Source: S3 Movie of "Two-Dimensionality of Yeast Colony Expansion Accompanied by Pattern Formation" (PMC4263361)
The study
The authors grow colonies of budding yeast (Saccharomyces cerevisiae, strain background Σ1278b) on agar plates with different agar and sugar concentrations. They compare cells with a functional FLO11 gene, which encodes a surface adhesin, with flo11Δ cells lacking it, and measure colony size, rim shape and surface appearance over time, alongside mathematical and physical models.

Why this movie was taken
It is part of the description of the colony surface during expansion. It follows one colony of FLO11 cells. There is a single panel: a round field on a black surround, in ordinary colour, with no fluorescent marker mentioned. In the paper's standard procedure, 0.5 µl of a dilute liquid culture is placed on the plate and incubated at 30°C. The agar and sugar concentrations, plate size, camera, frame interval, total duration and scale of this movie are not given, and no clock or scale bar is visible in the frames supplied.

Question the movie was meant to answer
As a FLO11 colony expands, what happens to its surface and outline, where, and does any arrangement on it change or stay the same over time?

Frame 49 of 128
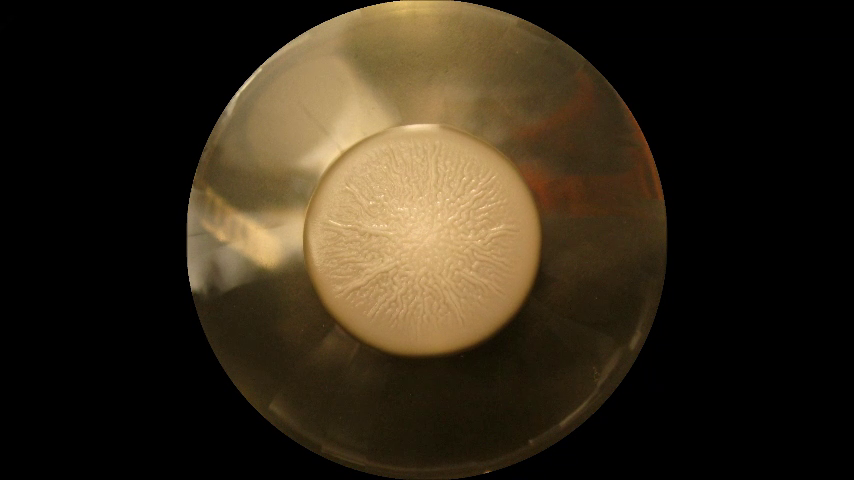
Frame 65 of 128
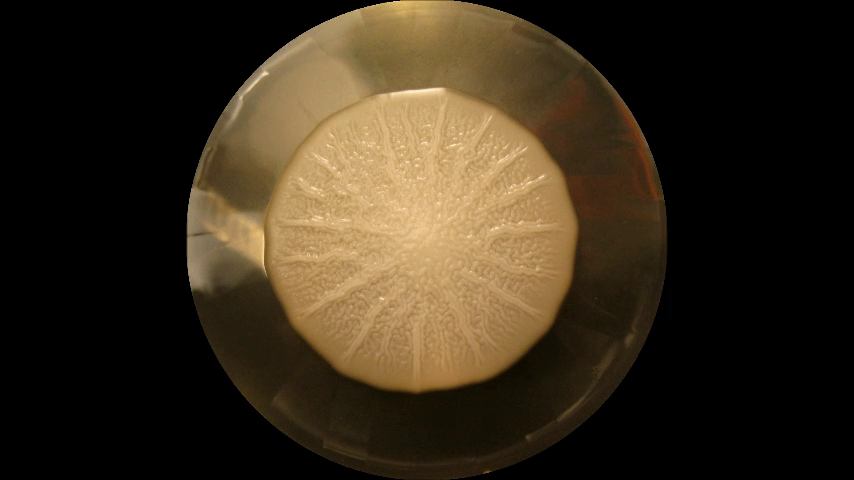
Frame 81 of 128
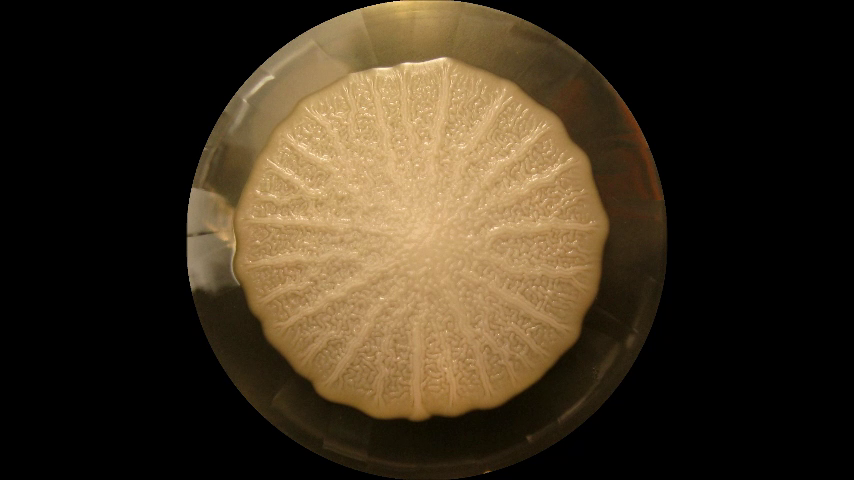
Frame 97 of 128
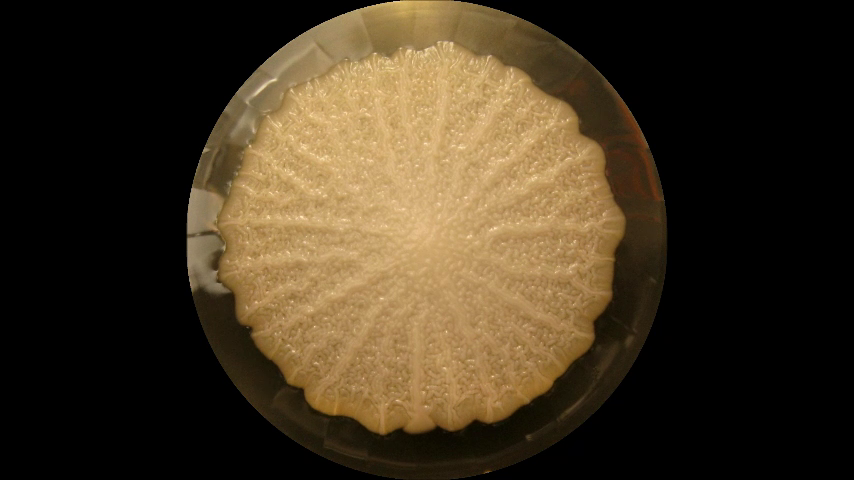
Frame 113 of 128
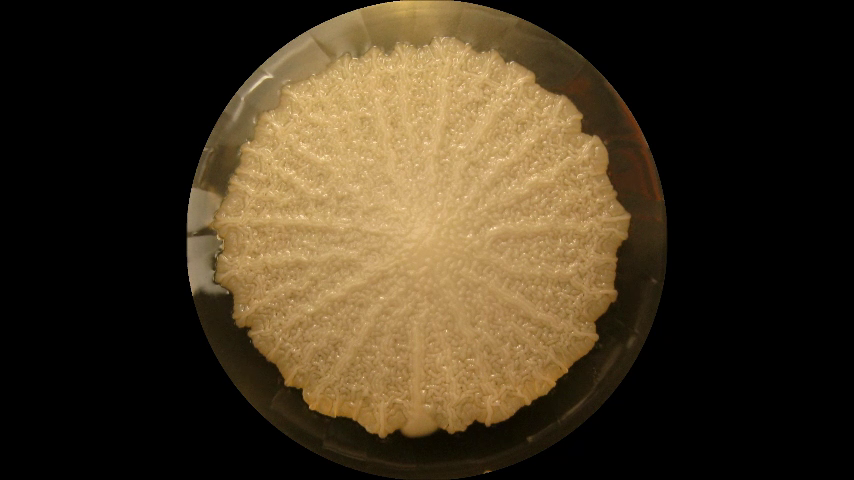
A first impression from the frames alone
One smooth, straight-sided stripe starts ahead of the folding front and ends in a widening fan that does not wrinkle. Seen: most spokes grow out of ridges already present. This one appears around frames 49-52 as a faint pale stripe inside the still-smooth band. It stays straight-edged, and wrinkles stop sharply at its sides. Its tip becomes a knob from about frame 69 and a fan by frames 88-97, when the rest of the rim is slowing. The fan stays smooth while neighbouring rim folds, and its tip still creeps outward late. Known: in expanding microbial colonies a straight-edged sector is typical of a clone with equal fitness, and a flaring one of a clone that spreads faster. Inference: this could be a heritable variant (weaker adhesion, altered matrix or ploidy) whose advantage shows only once its neighbours slow. It could also be a wide fluid-filled or detached blister that drains cells to its tip.

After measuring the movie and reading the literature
A smooth stripe fans out in wrinkled yeast
In the one wrinkling yeast colony filmed, one spoke stayed free of wrinkles and ended in a smooth lobe that widened as the colony edge slowed, which could be a patch of changed cells or just an unusually thick fold.

What cannot be tested comes first: this is one stripe in one colony, with no lineage marker, section or regrowth, so its cause is not established.

A FLO11 yeast colony spreads as an adherent sheet whose surface buckles into fine wrinkles and then into radial spokes that carry wrinkles themselves. One spoke here looks different. At six o'clock a pale line appears inside the smooth outer band, ahead of the wrinkles, firmly from about frame 49. It becomes a straight stripe fixed in the colony and is the least wrinkled strip among 720 directions (SD 3.15, colony median 6.52), though the next strip is not far behind (3.82). It ends in a knob and then a fan whose rim arc grows from about 16-21 px at frames 69-77 to 38.9 px at frame 113. Late on, the fan is a smooth dome beside scalloped, folded neighbours, ranking 4-18 of 256 for smoothness along the radius after frame 106. At frame 97 it is ordinary (159 of 256). The observation is therefore confirmed, with a later date for the fan's distinctness.

The growth evidence is mixed. The stripe tip matches the lower rim while expansion is fast (20.0 vs 20.0 px, frames 69-81), lags as it slows (12.0 vs 13.5, frames 81-97), and out-advances it only at the end (2.75 vs 1.25, frames 106-128). It never leads its neighbours. Most widening happens while the tip lags. A full-circle image-difference test did not single it out.

Two explanations remain close. A clonal sector that lost wrinkling (about 50%) is supported by the paper's own images: engineered flo11-deletion sectors in FLO11 colonies are smooth and pale, with wrinkles ending at their borders. Fast FLO11 silencing would not last, whereas stable smooth derivatives and smooth disomic strains are known. A genetically normal wide fold (about 40%) is supported by the outward taper at onset and by a smooth spoke of labelled FLO11 cells in S13, although that spoke sits in a notch. Blister or scratch are unlikely but not excluded.

The paper uses the movie for spoke spacing and branching and does not mention this stripe in the passages read. None of the four other movies opened shows a mature whole colony. At most this is a probable instance of known smooth-variant sectoring; the growth-phase reversal is a suggestion from one event. Picking and re-spotting cells from stripe, fan and flank would decide.

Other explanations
1) Unusually wide, genetically normal spoke (mechanical fold, delaminated ridge or channel delivering cells to the rim): about 40%. For: outward taper at onset, other spokes also end at rim bumps, smooth FLO11 spoke in S13G-H, and a thick ridge could spread sideways when the front slows. Against: neighbouring spokes seen are ragged with wrinkles on top, and late on end in thin sharp folds in a scalloped rim, while this ends in a smooth dome; the S13 spoke lies in a notch, this one on a bulge.
2) Fluid-filled blister or wet patch: about 5%. Against: same opacity as cell mass, no highlight along it, no collapse over about 80 frames. No section, so not excluded.
3) Scratch, dust or drier agar: about 5%. Against: nothing visible in the agar ahead of it; does not explain the fan.
4) Optical artefact: under 1%; fixed in the colony and present in sharp frames.
Correction to the first reader: in a radially growing colony equal fitness means constant angle (Fig 5A), so a straight constant-width stripe would be losing share. In frames 70-74 the angle falls from about 3.6 to 2.8 degrees at R=111-143, but later frames do not show this cleanly, so no fitness value can be given for the fast phase.

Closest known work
Nearest opened: PMC4263361 (source): engineered flo11-deletion sectors in FLO11 colonies are smooth and pale. Same look; those were deliberately mixed and get enveloped.
PMC3930820 (passages opened): wild structured-colony yeast give stable smooth derivatives (0.6% of subclones at 4 days to 7.5% at 22 days on fermentable medium). Same class of change; other strain, found by re-plating.
PMC5217112 (passages opened; reviews Tan et al. 2013): disomy XV or XVI turns fluffy colonies smooth. Possible mechanism only.
PMC6308949 (passages opened, review): variegated, fast-switching FLO11 expression in mats.
PMC5059437 (abstract only): late mutations surf at colony fronts.
Left as new, if the stripe is a variant: a time course of one such stripe inside a pure FLO11 colony with late sideways widening. n=1.

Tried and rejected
Row-by-row stripe width is unstable because neighbouring wrinkles interfere, so a constant width and loss of angular share are not claimed as firm. Full-circle rim change by image difference did not rank the fan among the most changing angles; it is affected by glare and bright background, but it is a negative result and the late-advance claim is limited to 20-150 degrees. Fan colour is inside the local range. Fan smoothness at frame 97 came out ordinary (rank 159 of 256). The 2 o'clock lobe carries folds and a sharp edge by frame 106, so it is not a second case.

